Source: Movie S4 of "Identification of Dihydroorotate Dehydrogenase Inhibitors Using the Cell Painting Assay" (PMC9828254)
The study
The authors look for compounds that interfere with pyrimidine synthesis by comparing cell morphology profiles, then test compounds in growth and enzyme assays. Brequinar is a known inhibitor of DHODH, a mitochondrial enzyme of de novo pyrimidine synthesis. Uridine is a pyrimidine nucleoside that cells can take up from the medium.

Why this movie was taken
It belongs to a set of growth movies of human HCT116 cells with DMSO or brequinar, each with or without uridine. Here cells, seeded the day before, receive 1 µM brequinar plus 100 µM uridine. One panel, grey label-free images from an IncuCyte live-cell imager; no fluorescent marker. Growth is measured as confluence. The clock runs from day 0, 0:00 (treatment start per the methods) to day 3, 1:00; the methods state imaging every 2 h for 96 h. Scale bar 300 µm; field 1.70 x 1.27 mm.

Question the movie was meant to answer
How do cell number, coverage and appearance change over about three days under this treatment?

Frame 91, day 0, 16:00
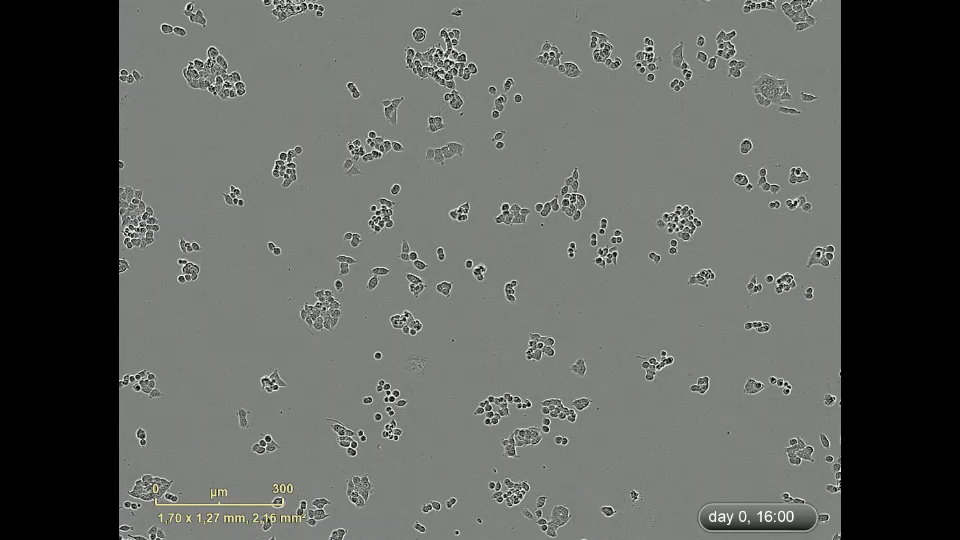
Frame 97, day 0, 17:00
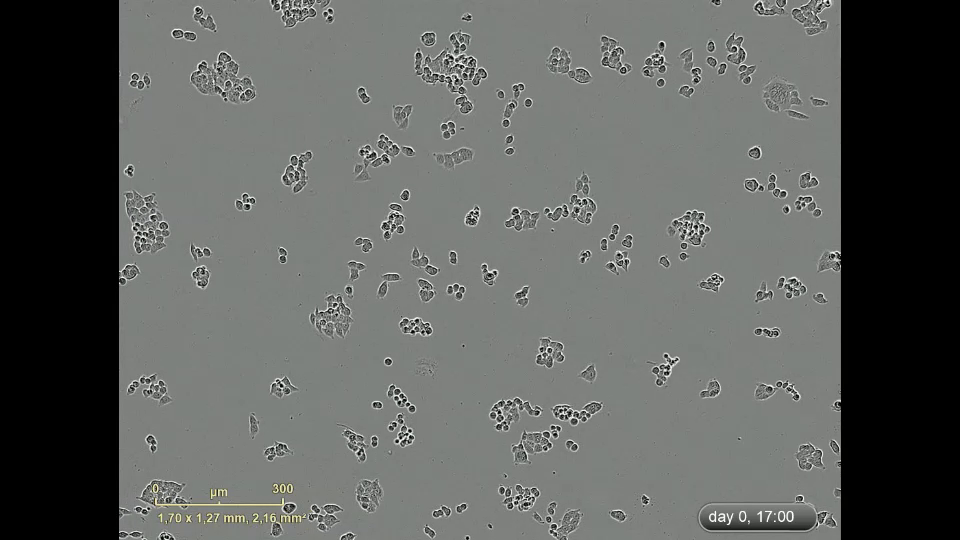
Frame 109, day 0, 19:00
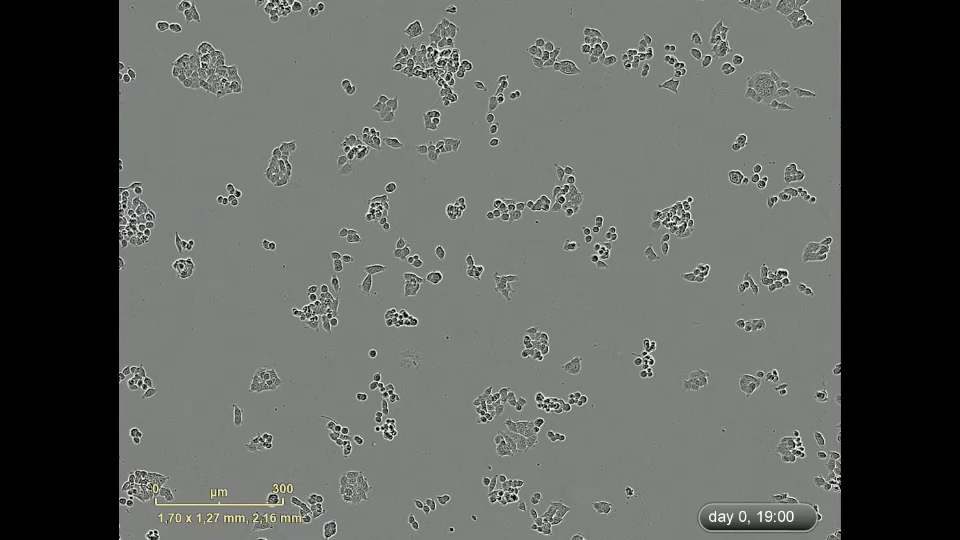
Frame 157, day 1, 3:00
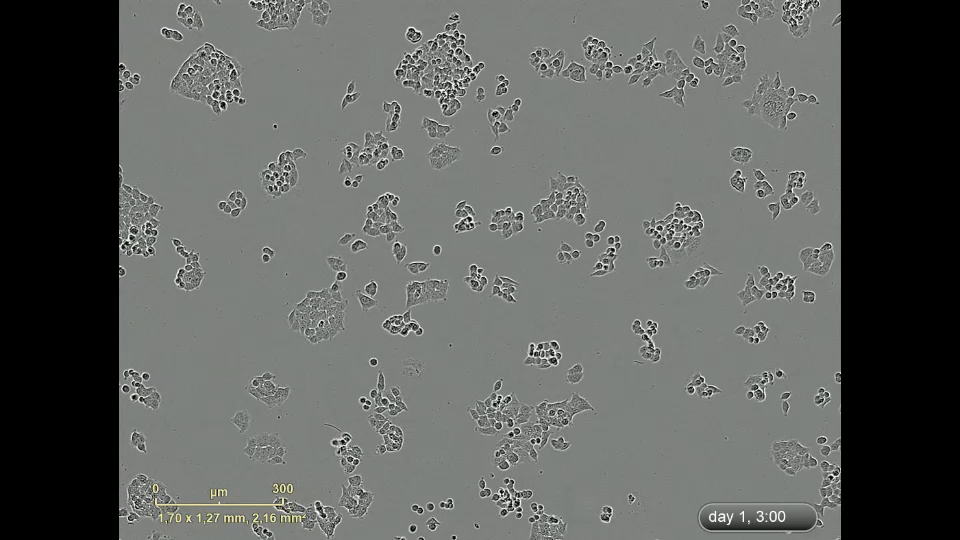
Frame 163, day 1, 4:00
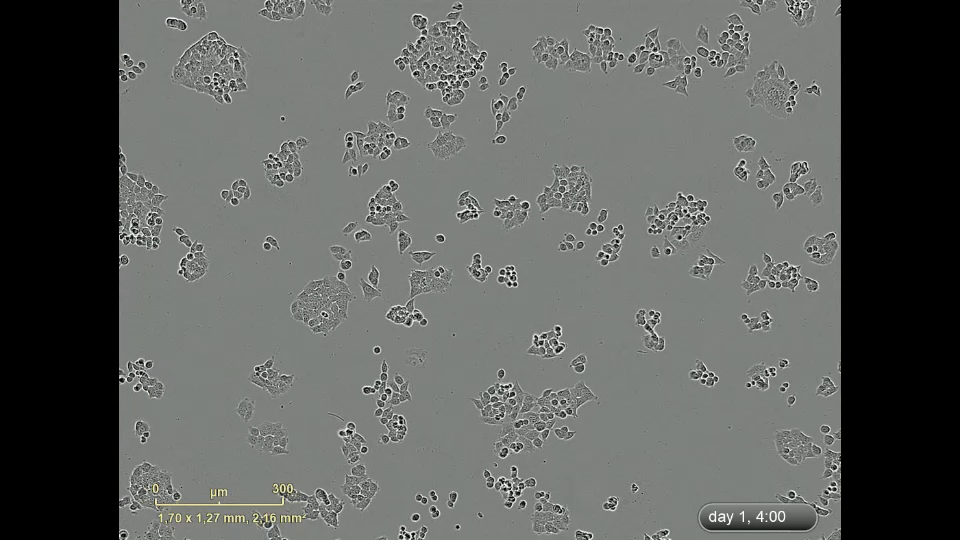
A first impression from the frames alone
Island rounding and flattening may recur roughly every 12–14 h, with neighbouring islands out of phase. Seen: the left island is most beaded at about 19–21 h, again at about 31–33 h (day 1, 7:00–9:00) and again at about 46–48 h, with flat states at about 27–28 h and 38–42 h. The central colony is beaded at about 25–28 h, 38–40 h and 52–54 h, with flatter states at about 33–36 h, 46–48 h and 56 h. The notes describe the rounding as reversible but not as recurrent. Three peaks per island at similar spacing suggest a colony-level rhythm with different phases. Inference: this could be partly synchronous mitosis within clonal islands, or relaxation cycles of actomyosin tension and adhesion. The spacing is shorter than the roughly 19 h area doubling, which argues against one mitotic wave per cycle unless loss or compaction hides growth. Known: sister cells often divide close together, and synchrony decays over generations. Caveat: only two islands were read by eye from selected times, so an irregular process could look periodic.

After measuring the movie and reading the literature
Some cell islands round and divide in waves
In four movies of growing colon cancer cells, about half to two thirds of the small cell islands rounded up in waves about 14 hours apart, each island on its own schedule, most likely because related cells divide at about the same time.

The first reader saw two islands of HCT116 cells turn from flat to beaded and back every 12-14 h, out of phase. This is real. After correction for stage shifts, the left island has waves of round cells near 19, 33 and 47 h, with 0-2 round cells between the later waves. The central colony has broader waves near 24-29, 39 and 51-54 h. Over 28 islands the mean autocorrelation at 13-15 h is 0.20 against a null of 0.08 (p 0.002), but only 14 of 28 islands are individually clear (null 95%: 9). Three of three other growing movies repeat it; 63 of 106 islands in the four growing movies pass. Two of two arrested movies do not show it in the same window. An earlier, looser per-island score was no better than noise and is withdrawn. Phases show no alignment between islands.

The likely cause is loosely synchronous division. In seven islands viewed closely, chosen for strong recurrence, single round cells give way to tight pairs that respread. In the left island counts go 18, about 40, 81 across two waves. Island area doubles in a median 14.9 h, so the reader's objection, a 19 h doubling, does not hold. Trough-to-trough count ratios are near 2 in the growing movies and 1.6-1.7 in the arrested ones.

One test went the wrong way. If division were confined to waves, counts should stall between them; the automatic count rises faster there instead. Flattening makes cells easier to count, which may explain it, but this is inference. Tracking nuclei would settle it and cannot be done here. A mechanical rhythm that adds to division is therefore not excluded. Clonality, inheritance and contact coupling are untested.

The paper plots mean confluence (Figures 3 and S5) and sparse stills (Figures S6 and S7), and nothing found there mentions recurrence. By eye, Figure S6 places this field in its DMSO rows, not brequinar plus uridine, and both DMSO rows look like one field. The finding should not be tied to uridine rescue.

Stepwise, synchronized growth of colonies is already published for stromal cells (PMC13473582), and cycle lengths correlate to second cousins (PMC7018508). What remains new is a label-free case in a common cancer line, with neighbouring islands on separate schedules. It is mostly ordinary biology. Its use is a caution: at one time point, neighbouring islands in the same well can look like different phenotypes, and a mean confluence curve hides this.

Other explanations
1. Actomyosin/adhesion relaxation not tied to division (about 8%). For: islands contract when beaded, and the step-growth test did not show a stall. Against: pairs appear in waves, interval equals doubling time in 4 of 4 growing movies, no 14-h recurrence in 2 of 2 arrested ones. Not excluded: division and tension may both contribute, and mitotic rounding itself loosens the island.
2. Handling, temperature or focus (about 2%). For: plate shifts, one -0.20 step in s002. Against: phases spread.
3. Noise read as rhythm (about 2%). For: half the islands here fall below the score, and the any-lag score was uninformative. Against: 4 of 4 growing movies beat the null, 63 of 106 islands r>0.2.
4. Sub-case of the best explanation: active coupling by contact or secreted signals, rather than shared ancestry. Untested.
5. Drug or uridine effect: little support; the recurrence is in all growing movies, and by eye this field appears in the DMSO rows of Figure S6.

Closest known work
Nearest, PMC13473582 (opened, passages): 32 single-cell-derived human bone marrow stromal colonies; growth curves with steps from synchronized mitoses, more than an uncorrelated branching model gives. Same: colony-level division waves. Different: proven clones and single-cell lineages, primary cells that are far apart; step growth shown there, not here.
PMC7018508 (opened, passages): cycle lengths correlate to second cousins in neuroblastoma and mouse ES cells; a possible mechanism, no island rounding.
PMC10878516 (opened, passages): label-free mitosis detection in iPSC colonies; no synchrony result in passages read.
PMC6303304 (not opened; abstract opening): sister correlations.
Left as new: only the HCT116 case, with neighbouring islands in one well out of phase and visible as rounding in label-free images.

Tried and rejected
- Any-lag score >0.3 per island: equals noise; withdrawn.
- Arrested and growing movies were first compared over different windows; repeated with matched windows.
- Step-growth test: came out against a stall between waves.
- Laplacian round-cell detector missed nearly all visible round cells; replaced by a disc-and-ring filter that follows visible states.
- First mask overstated coverage (17%); corrected mask 8.5%, near Figure 3A.
- Excess variance between islands mixes timing with standing differences; not used.
- Literature searches found no direct HCT116 report; the search covers only open titles and abstracts.

